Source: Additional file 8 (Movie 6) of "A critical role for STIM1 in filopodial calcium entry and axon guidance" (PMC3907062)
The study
The authors image calcium in growth cones, the motile tips of growing axons, of cultured Xenopus embryonic spinal neurons. They test whether the endoplasmic reticulum calcium sensor STIM1 and the plasma membrane channel TRPC1 have a part in calcium signals and axon guidance.

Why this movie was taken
It is the TRPC1 knockdown condition in a set of recordings made without an added guidance cue or store depletion. The neuron comes from an embryo injected with a morpholino against Xenopus TRPC1 (XTRPC1-MO) and with mRNA for Lck-GCaMP3, a membrane-tethered calcium indicator that reports calcium near the plasma membrane. It is in Modified Ringer solution (1 mM external calcium), on poly-D-lysine and laminin. Single panel, wide-field fluorescence, 60x objective. Pseudocolour shows indicator intensity: black lowest, white highest. Images were captured every 200 ms over about 7 min; the printed clock runs from 0.0 to 418.6 sec, and the file seems to hold only part of the captured frames. No scale bar is visible.

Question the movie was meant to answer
In this condition, does the calcium signal change over time in the growth cone and its filopodia, and if so where and how often?

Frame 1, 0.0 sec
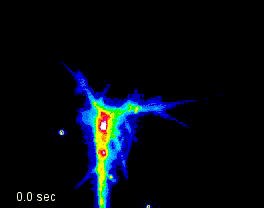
This is the growing tip of a *Xenopus* spinal axon: the shaft feeds a thicker central domain, from which thin lamellar veils and actin-supported filopodia reach out to sample the laminin. In these neurons, earlier work showed that brief calcium rises in filopodia and across the growth cone regulate advance and turning. TRPC1 is one route for calcium entry across the plasma membrane, and STIM1, which senses falling calcium in the endoplasmic reticulum, can couple store emptying to such entry. The morpholino should lower TRPC1, so the recording asks whether spontaneous calcium signals persist without a cue; the knockdown itself cannot be seen here.

At the start, the growth cone is spread and branched, with two main processes diverging from its leading end, one ending in a fork of fine filopodia, and thin veils flanking the axon. Lck-GCaMP3 signal is highest in the central domain, with a second, smaller peak just behind it, and low in veils and filopodia. That gradient need not mean high central calcium: thicker regions stack more labelled membrane in a wide-field image, and the peaks may be membrane folds or vesicle clusters. A single frame gives a baseline; only changes over time can reveal calcium transients.

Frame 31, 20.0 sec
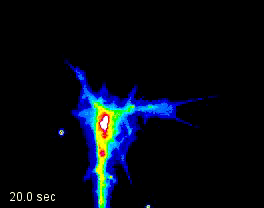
The growth cone is remodelling its edge while its calcium signal shows no clear transient. A new filopodium grew from the leading margin near the base of the forked process within about 10 seconds and is still there. The filopodium tipping the other process lengthened for about 5 seconds, shortened sharply by 8 seconds and has partly regrown, and one beside the axon shaft partly withdrew. The end of the forked process has broadened between its two filopodia, probably as branched actin assembly pushes a veil forward along them. So the actin machinery remains active in this neuron.

The Lck-GCaMP3 signal does not jump in any filopodium or across the growth cone. In the central domain the brightest patch enlarged gradually, while the smaller peak behind it faded and the shaft hardly changed. Such slow, opposite shifts fit membrane or vesicles redistributing better than a shared calcium wave, though a modest local calcium rise in the centre cannot be excluded.

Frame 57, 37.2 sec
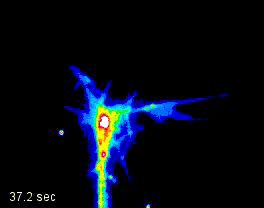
The growth cone keeps reorganising its periphery without a clear calcium transient. Its forked process is advancing: the upper filopodium has lengthened and thickened, and the lower one has swung nearer to it and extended, with membrane filling out along its base. Actin polymerisation at their tips, with veil spreading between, probably drives this. The other process has exchanged its thin tip for a broader, side-branched end. A flank filopodium has extended, while a short one between the two processes collapsed and another soon grew nearby. The veil below the forked process has pulled back, so protrusion and retraction run side by side.

A small Lck-GCaMP3 spot travels outward along the forked process over several seconds. That movement fits a labelled vesicle or membrane fold better than a stationary calcium microdomain. The central patch has become rounder, and the smaller peak behind it has brightened again, so their earlier opposite trend did not hold, weakening the redistribution argument. A small central calcium rise remains possible, but it has not spread into the filopodia.

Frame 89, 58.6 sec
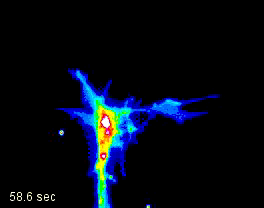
The growth cone is redistributing its edge, consolidating one process and spreading veil beside another, still without a clear calcium transient. The unforked process has lost its side branch and become a thicker, straighter strand, while the flank filopodium extends and its base tapers. The forked process's neck has thinned as a low veil spreads beneath it toward the central domain, and by about 53 seconds a small gap has opened between neck and veil, so the veil's outer edge forms a rim. The upper filopodium shortens and the lower one thickens, and a trailing filopodium beside the axon withdraws. Local differences in actin assembly, retrograde flow and adhesion to laminin probably decide which parts persist.

The Lck-GCaMP3 spot in the forked process moved farther out, then came back and faded, so its travel was not simply outward. A vesicle changing direction or a shifting membrane fold remains likelier than a calcium microdomain. Centrally, the main patch shrinks as a small peak emerges behind it, and the rear peak dims and recovers. These piecemeal changes suggest membrane rearrangement, though small local calcium changes remain possible.

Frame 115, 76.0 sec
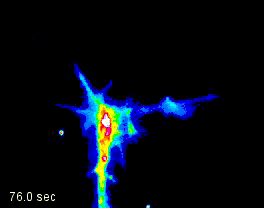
The growth cone is withdrawing membrane from around its forked process, which is becoming a single-tipped one. The gap in the veil under the process's neck persists inside a thin outer rim, and that rim withdraws between about 67 and 69 seconds, leaving the neck spanning the space alone. The lower filopodium shortens into a blunt veil while the upper one persists, probably because its adhesion and actin assembly better resist retrograde flow. Elsewhere the unforked process narrows into a tapered filopodium and the flank veil widens, so loss is local rather than a general collapse.

Lck-GCaMP3 signal rises modestly in a patch at the central domain's margin, beside the withdrawing rim. It brightens over a few seconds, is near its peak by 64 seconds, just before the rim goes, then lengthens along the edge. Membrane piling up there is the likelier cause, but a local calcium rise helping trigger retraction is possible. No transient spreads into filopodia, and the main central patch changes little.

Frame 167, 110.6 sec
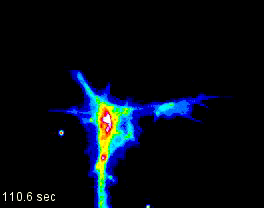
The growth cone is rebuilding its periphery. The veil on the side facing the forked process spreads back along the axon and joins the base of a trailing filopodium by about 98 seconds. The unforked process briefly extends a thin tip, then shortens into a blunter end, while the flank veil shrinks around a persisting filopodium. At the forked process's end, the leading filopodium lengthens and fine filopodia sprout from the veil beneath it, so its single-tipped state was temporary. Actin assembly probably outpaces retrograde flow at some sites and falls behind at others.

In the forked process, a compact Lck-GCaMP3 spot brightens at about 81 to 85 seconds, dims, and flickers again at 96 and 99 seconds at slightly different places nearby. Brief local calcium events are possible, but a vesicle or fold moving through focus would look the same, and nothing spreads into the filopodia. The patch at the central domain's margin fades into a thin rim as the adjoining veil spreads, which suits piled-up membrane flattening out, although a decaying local calcium rise remains possible. A small spot in the flank veil, seen from about 91 seconds, moves rearward and reaches the central domain's edge by about 107 seconds, more like a carried vesicle or fold than a fixed calcium microdomain. No transient spreads through the growth cone.

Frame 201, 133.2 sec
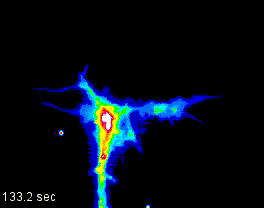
The growth cone is exploring sideways again. The unforked process, blunt until about 117 seconds, sends out a long lateral filopodium and a short forward one by 122 seconds while its shaft shortens. Actin assembly at a few tip sites probably drives this, though a filopodium swinging into focus could look similarly sudden. The flank filopodium shortens, then re-extends at a new angle from a broadening veil. On the opposite side, the veil margin draws in to a pointed corner ending in a thin strand, as if an adhesion holds there while membrane around it retracts. Veil also refills the neck of the forked process.

Lck-GCaMP3 signal rises and falls at that veil corner: a spot strengthens until about 116 to 124 seconds while staying in place, then fades over some 15 seconds. It lies next to where the margin patch brightened at 64 to 76 seconds, so a site of recurring slow calcium entry is possible; membrane gathering at the retracting corner would look alike. The central patch consolidates and grows slightly, while the rear peak brightens and then dims. The flank spot shuttles between the veil and the central domain's edge several times, so it is not simply carried inward. The new filopodia extend without a visible calcium flash, but a faint one could escape this display.

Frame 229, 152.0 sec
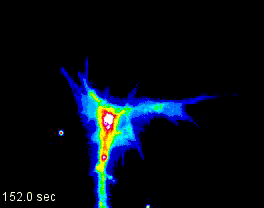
The growth cone is turning the gap between its unforked process and flank filopodium into continuous veil. The long lateral filopodium swings until its tip nearly meets the flank filopodium at about 139 seconds. Both then shorten to stubs by 149 seconds while membrane fills the angle between their bases, probably through branched actin assembly along the filopodial roots as their tips lose to retrograde flow. A long filopodium then projects from this veil's outer edge in under 3 seconds. That is fast enough that a filopodium swinging into focus is as plausible as new growth. The forked process's leading filopodium also lengthens, and a faint new one appears near its base.

Lck-GCaMP3 signal shows no flash in the veil or accompanying these filopodia. It does strengthen along a streak at the unforked process's base, beside the filling veil, from about 145 seconds, and is still bright at 152. Such a lasting line suits membrane or organelles entering the base as the process shortens, though a sustained local calcium rise is possible. The main central patch loses its rearward extension and becomes compact, and the outer spot in the forked process fades, again piecemeal changes. The periphery can therefore reorganise without a resolved calcium transient.

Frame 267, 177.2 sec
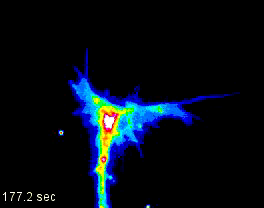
The growth cone is spreading veil under the forked process's neck and broadening the unforked process's tip. The neck veil advances into the open angle beside the central domain, mostly between about 156 and 173 seconds. From 160 seconds, a small Lck-GCaMP3 spot drifts through it, with a pause and a short step back, toward the central domain and the veil corner while the veil's outer edge spreads. This suggests a vesicle or membrane fold carried inward by retrograde flow, with actin assembly outpacing that flow at the edge.

On the unforked process, the long flank filopodium steadily shortens as veil moves forward between the filopodial roots, forming a blunt tip by 173 seconds, while the foremost filopodium lengthens. The veil corner's thin strand persists, consistent with a lasting adhesion.

Lck-GCaMP3 signal brightens locally in the forked process near 155 seconds and again, more weakly, near 165 seconds, each time dimming within about 3 seconds. Those could be small calcium events or overlapping membrane spots, since neither spreads. The central patch changes shape modestly, with no growth-cone-wide transient.

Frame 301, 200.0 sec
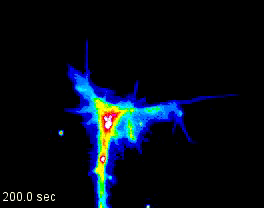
The growth cone is trading veil for filopodia at the end of its forked process. The blunt lower tip draws back, and by 189 seconds a long filopodium projects from it. This shortens by 192 seconds, then re-extends toward the axon side by 200 seconds beside a second, shorter one, while the leading filopodium persists. Actin assembly at those tips probably alternates with retrograde flow. On the unforked process, the foremost filopodium lengthens between 184 and 189 seconds, then holds, while veil fills along its neighbour.

Lck-GCaMP3 signal strengthens over about 10 seconds along a narrow line crossing the neck veil, reaching the veil corner, and persists. A membrane fold, perhaps over an actin bundle, fits this lasting shape better than a calcium transient. The small spot beside it now hovers, dimming and returning, which weakens the earlier inward-transport reading. The central patch breaks up as the shaft's peak brightens, again with no spreading signal or flash in the filopodia.

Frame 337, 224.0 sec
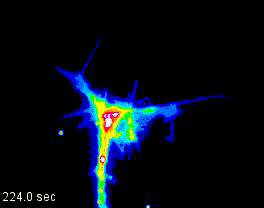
The growth cone is sharpening the unforked process into a filopodium while membrane material moves outward along a filopodium of the forked one. The unforked process narrows and its blunt veil tapers and extends forward, probably as bundled actin replaces a broad branched network. Its foremost filopodium stays nearly straight until about 212 seconds, then pivots toward the forked process by 220 seconds, suggesting weak attachment to laminin along its length.

At the forked process, the shorter of the paired filopodia disappears and the longer one swings toward the axon, ending in a small hooked foot. A small Lck-GCaMP3 spot leaves its base and nears the tip by 216 seconds, then fades. Slow, steady outward travel favours a vesicle or membrane swelling over a calcium transient, which typically rises in place faster.

The spot hovering in the neck veil joins the line's base by 208 seconds. Later the line and veil toward the axon brighten modestly. Membrane thickening is likely, but a small local calcium rise remains possible; no growth-cone-wide transient appears.

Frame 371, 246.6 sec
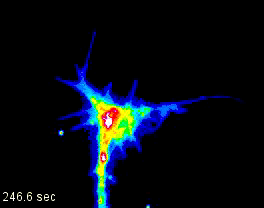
The growth cone is turning its neck veil into thicker, central-type cytoplasm while closing a gap beside it. Lck-GCaMP3 signal climbs gradually across the veil between the axon and the bright line, until the line merges into a broad plateau continuous with the central domain. This slow, lasting spread fits engorgement, in which organelles and membrane invade a veil behind the actin edge. A sustained local calcium rise could look the same, but the filopodia and shaft do not brighten with it.

The forked process's hooked filopodium swings inward and meets the veil edge by 232 seconds, enclosing a hole that membrane largely fills by 246. This resembles the earlier filling between filopodia, probably by branched actin spreading from their bases. The unforked process sprouts a short filopodium beside its long one, whose base thickens, and a filopodium on the leading margin gains a broader base. A small spot at the axon-side flank appears by about 228 seconds and stays, so it is a candidate microdomain or a parked vesicle, not a brief transient.

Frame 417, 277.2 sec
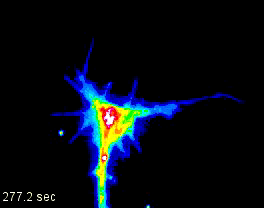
The growth cone is consolidating its central domain while its unforked process makes a brief exploratory excursion. That process's lateral filopodium extends rapidly between 252 and 261 seconds, bends by 272, then shortens sharply by 277 as veil broadens around its base. The bend suggests slack from a poorly anchored tip before retrograde flow, or loss of actin support, wins. Flank filopodia instead lengthen modestly from a widening veil.

The hole beneath the forked process was not simply filled, as I suggested earlier: its lower rim draws up against the neck, and a last small gap at 261 seconds closes by 266, leaving a compact strand.

The Lck-GCaMP3 plateau persists and fills in toward a straighter margin, favouring engorgement over a brief calcium event. The central patch brightens modestly, so a local calcium rise remains possible. The flank spot wanders, nears a filopodium's base by 272 seconds, then disappears, making a parked vesicle or fixed microdomain less likely. No filopodial flash or spreading transient appears.

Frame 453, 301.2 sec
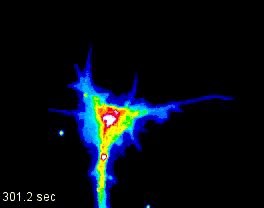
The growth cone is building a broad veil along the flank below its unforked process. The lower flank filopodium shortens steadily until about 289 seconds and is then absorbed as membrane fills between it and its persisting neighbour, leaving a rounded edge by 293. Branched actin assembly around the filopodial roots probably outpaces retrograde flow there. The veil's Lck-GCaMP3 signal strengthens as it spreads, slowly and without a return to baseline, so added membrane or thickness explains it better than a transient. The short leading-margin filopodium between the two processes also bends and merges into veil, while one beneath the forked process retracts.

A small Lck-GCaMP3 spot appears at the unforked process's edge by 281 seconds, stays put until about 289, moves outward by 297, then slips back slightly. Its persistence and movement favour a vesicle or membrane fold, although a local calcium site moving with the edge is possible. The central patch changes from elongated to broader, but no transient spreads into the filopodia.

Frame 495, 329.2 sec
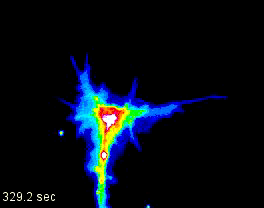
The growth cone is reshaping the flank veil it had just built. The veil's rounded rear lobe draws in toward the axon from about 308 seconds and is notched from about 320, leaving a ragged corner, while its front part widens and thin membrane spreads farther back beside the shaft. The veil as a whole does not shrink, so this is a shift forward with a local retraction; retrograde flow probably wins where adhesion is weak. The flank filopodium shortens and tilts forward, and the unforked process loses its side filopodium while its two tip filopodia become more nearly equal.

The Lck-GCaMP3 spot at the process's edge appears to slip back to near the flank filopodium's base by 307 seconds. It hovers there, then is lost at the central domain's margin by 329. This further favours a vesicle or fold over a fixed calcium microdomain.

The plateau below the forked process dims and narrows toward the axon, as thin veil remains outside it. Its engorgement was therefore less lasting than I suggested; organelles may be withdrawing, or a slow local calcium rise may be decaying. The central patch fuses with its small neighbour, but no transient reaches the filopodia.

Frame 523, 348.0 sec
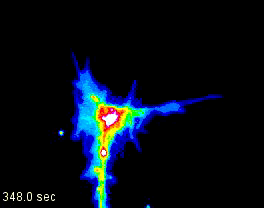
The growth cone is smoothing its flank and thinning the veil beneath the forked process. The flank veil fills its notches by about 336 seconds, so the earlier retraction was temporary. Its filopodium persists until 344 and is gone by 348, leaving a straighter margin with a pointed rear corner. The unforked process broadens toward its tip, probably as branched actin spreads between filopodial roots.

Under the forked process, veil draws inward and a small dim pocket appears by 341 seconds, bordered by a thin strand. Retrograde flow probably withdraws membrane there while an actin bundle or adhesion holds the strand.

Lck-GCaMP3 signal rises at the base of the unforked process around 341 seconds, then stretches outward into a short rod that remains at 348. A small calcium event could begin this way, but elongation and persistence favour a vesicle or membrane fold. Another spot separates from the shaft by 333 and lingers in the adjoining veil, brightening slightly at the end. The central patch loses its rear tail, with no spreading transient or filopodial flash.

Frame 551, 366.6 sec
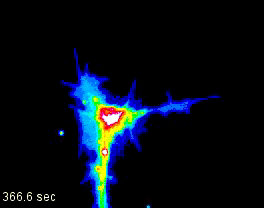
The growth cone is extending its flank veil rearward along the axon while sprouting new filopodia on both processes. The pointed rear corner leaves a dim gap beside the shaft veil, which narrows to a pocket by 360 seconds and fills by 363. Branched actin probably spreads from both sides. Meanwhile, the outer margin near the unforked process's base becomes notched, suggesting local retraction. This process sends out side filopodia from about 357 seconds, and the forked process grows a short one by 363. The pocket beneath the forked process's neck also closes by about 357, so that withdrawal was temporary.

The Lck-GCaMP3 rod shortens into one spot, then becomes two by 355 seconds. The inner spot stays near the central domain while the outer one moves toward the margin and dims, favouring separating vesicles or folds over a fixed calcium microdomain. The central patch broadens and signal widens gradually along the adjoining shaft; thickening is likely, though a slow calcium rise remains possible. No filopodial flash is resolved.

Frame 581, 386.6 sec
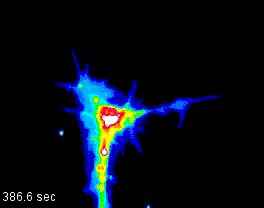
The growth cone is spreading the front of its unforked process while thicker cytoplasm draws back from the rear flank veil. The process's veil widens toward the forked process and takes in a side filopodium by about 380 seconds. On its opposite side, the flank notch partly fills and two filopodia lengthen. Farther back, the veil's brighter part tapers toward the shaft, leaving a thin, continuous rim; retrograde flow probably carries material inward there while adhesions hold the edge. The forked process swaps one side filopodium for another: one is gone by 380 seconds while the opposite one grows steadily from about 373, as veil condenses at its base.

The outer Lck-GCaMP3 spot moves forward, dims along the margin, then reappears brighter near a filopodium's base at 386 seconds. A travelling vesicle or fold remains likelier, though that last brightening could be a small local calcium event. A streak ahead of the shaft peak strengthens slowly, but no transient spreads through the growth cone or into filopodia.

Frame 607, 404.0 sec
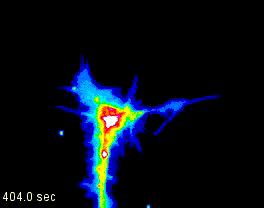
The growth cone is drawing material back from its outer flank while thickening the leading veil between its two processes. The brighter flank cytoplasm narrows toward the shaft, leaving a dim rim, and the unforked process hollows along that side into a tapered tip. Its longest filopodium shortens and pivots toward its neighbour. Retrograde flow probably dominates there, while actin assembly and incoming membrane build up the leading side. The forked process's lateral filopodium lengthens and swings steadily toward the axon, suggesting tip growth with weak attachment to laminin. A short filopodium also emerges from the veil beside the shaft by about 392 seconds.

The outer Lck-GCaMP3 spot steps outward to a filopodium's root between 389 and 392 seconds, then stays there, dimmer, as veil retreats around it. This weakens the possible calcium event I raised last time and favours a vesicle or fold. The streak joining the shaft peak to the central patch strengthens slowly; thickening or a slow calcium rise could explain it. No filopodial flash or spreading transient is resolved.

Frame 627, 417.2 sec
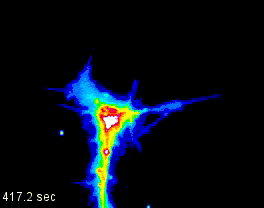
The growth cone is rebuilding the flank of its unforked process and again enclosing a gap beneath the forked one. The forked process's lateral filopodium keeps swinging toward the axon and meets the veil edge by about 416 seconds, repeating the contact seen near 232 seconds. On the unforked process, the paired tip filopodia become one by 408 seconds and the tip shortens, while veil refills the hollowed outer flank from about 410 seconds. Branched actin assembly probably spreads around the root of the lengthening flank filopodium there.

The outer Lck-GCaMP3 spot moves out along that filopodium by 408 seconds, before the veil advances around it, then slips rearward and fades, again favouring a vesicle or fold. The streak behind the central patch thins and the shaft peak shrinks, so that slow strengthening did not last.

Near the recording's end, remodelling continues without a resolved filopodial flash or growth-cone-wide transient. Attributing this quietness to TRPC1 knockdown requires control neurons, and skipped frames could hide brief or faint events.

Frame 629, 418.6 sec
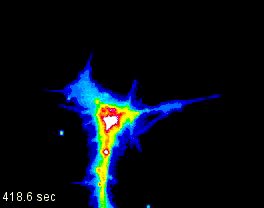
The growth cone barely changes in these last 1.4 seconds, as expected for actin-driven remodelling that has mostly taken several seconds. The gap under the forked process's neck narrows slightly as its bordering filopodium lies closer to the neck, but it remains open. If it followed the earlier closure near 261–266 seconds, the filopodium would be drawn up against the neck, but the recording ends before that can be tested. A small Lck-GCaMP3 spot is visible at the flank veil's corner, near the filopodium root; it may be the faded vesicle or fold returning to view, and one frame cannot show a calcium event.

The central patch, shaft peak and filopodia keep essentially the same signal. Across the recording, this TRPC1-morpholino neuron shows slow, local Lck-GCaMP3 changes, often moving with membrane, plus a few brief spots in the forked process, but no resolved filopodial flash or growth-cone-wide transient. In the study's recording of spontaneous signals without the morpholino, filopodia flash for several seconds at a time and the leading veil lights up once, so events of that kind would have shown here. That fits reduced calcium signalling, but one neuron per condition cannot establish it. The active periphery shows that protrusion does not require transients detectable here.

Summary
This spinal growth cone explores laminin by repeatedly extending and withdrawing filopodia and veils, probably through actin assembly opposing retrograde flow at local adhesions. Its two processes behave independently. The forked one loses its lower branch by about 76 s and resprouts by 110 s. The unforked one alternates between blunt veil and filopodia, sending out a long lateral filopodium at 122 s. Veil fills between neighbouring filopodia at 139–149 s, and a gap under the forked process closes by 266 s. The flank veil spreads by 301 s, shifts forward as its rear corner retracts by 329 s, extends rearward again by 360 s, then thins steadily to 404 s and beyond.

Lck-GCaMP3 signal stays highest in the central domain, which broadens toward the forked process mainly at 216–232 s. Part of that plateau dims by 333 s, but the bright centre is still larger at 418.6 s than at the start. Small spots move through veils and along one filopodium, suggesting membrane traffic. Despite constant remodelling, the growth cone makes little net advance.

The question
For this neuron, the indicator signal does change, but slowly and locally, mainly in the central domain (compare 0.0, 224.0 and 348.0 s), shaft peak and nearby veil. I resolved no filopodial flash or growth-cone-wide transient. The study's recording of spontaneous signals without the morpholino (its Movie 4), displayed the same way, shows five filopodial flashes lasting about 4–8 s and one transient across much of the leading veil in the same time. The same search finds none of comparable extent here, or in the recording with dominant-negative STIM1. So flashes like the control's were absent here, not overlooked.

The nearest candidates here are brief spots in the forked process (81–85, 96–99, 155 and 165 s), a rise at the unforked process's base near 341 s, and a veil-corner site that brightens and fades twice over tens of seconds (64–76 and 116–124 s). Moving or overlapping membrane could explain each, so I cannot give a reliable event frequency. Total signal also climbs by about a quarter while cell area grows about 15%, so spreading explains only part of it; the STIM1 recording climbs similarly. Very short or faint events could still be missed, display colour is not calibrated calcium, and wide-field intensity mixes calcium with membrane thickness. One neuron per condition fits a loss of flashes without TRPC1 but cannot establish it.

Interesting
First, filopodia may template veil: membrane fills between their roots at 139–149 s, and thin rims or filopodia border gaps under the forked process at 53–69, 232–266 and 416–418.6 s. I am fairly sure of the pattern, less of the mechanism, since the first rim simply withdrew and the second gap closed partly by drawing up its rim. Imaging labelled actin while inhibiting Arp2/3 would test it.

Second, Lck-GCaMP3 spots move both ways, including outward along a filopodium at about 207–216 s and back and forth at the flank near 107–133 s, and so may be vesicles or membrane folds. Confidence is moderate. A calcium-insensitive Lck-tagged marker imaged alongside would follow vesicles or folds but not calcium microdomains; it would also show whether the veil corner's two rises were calcium.

Third, the central domain broadens without clear net advance, and the shaft peak stays within a short stretch of axon. This could reflect stalled engorgement and an anchored organelle or membrane cluster. I am confident of the persistence, but not the cause; a slow calcium rise could contribute. Ratiometric calcium imaging with microtubule and ER markers, in control and rescued neurons, would separate these possibilities.

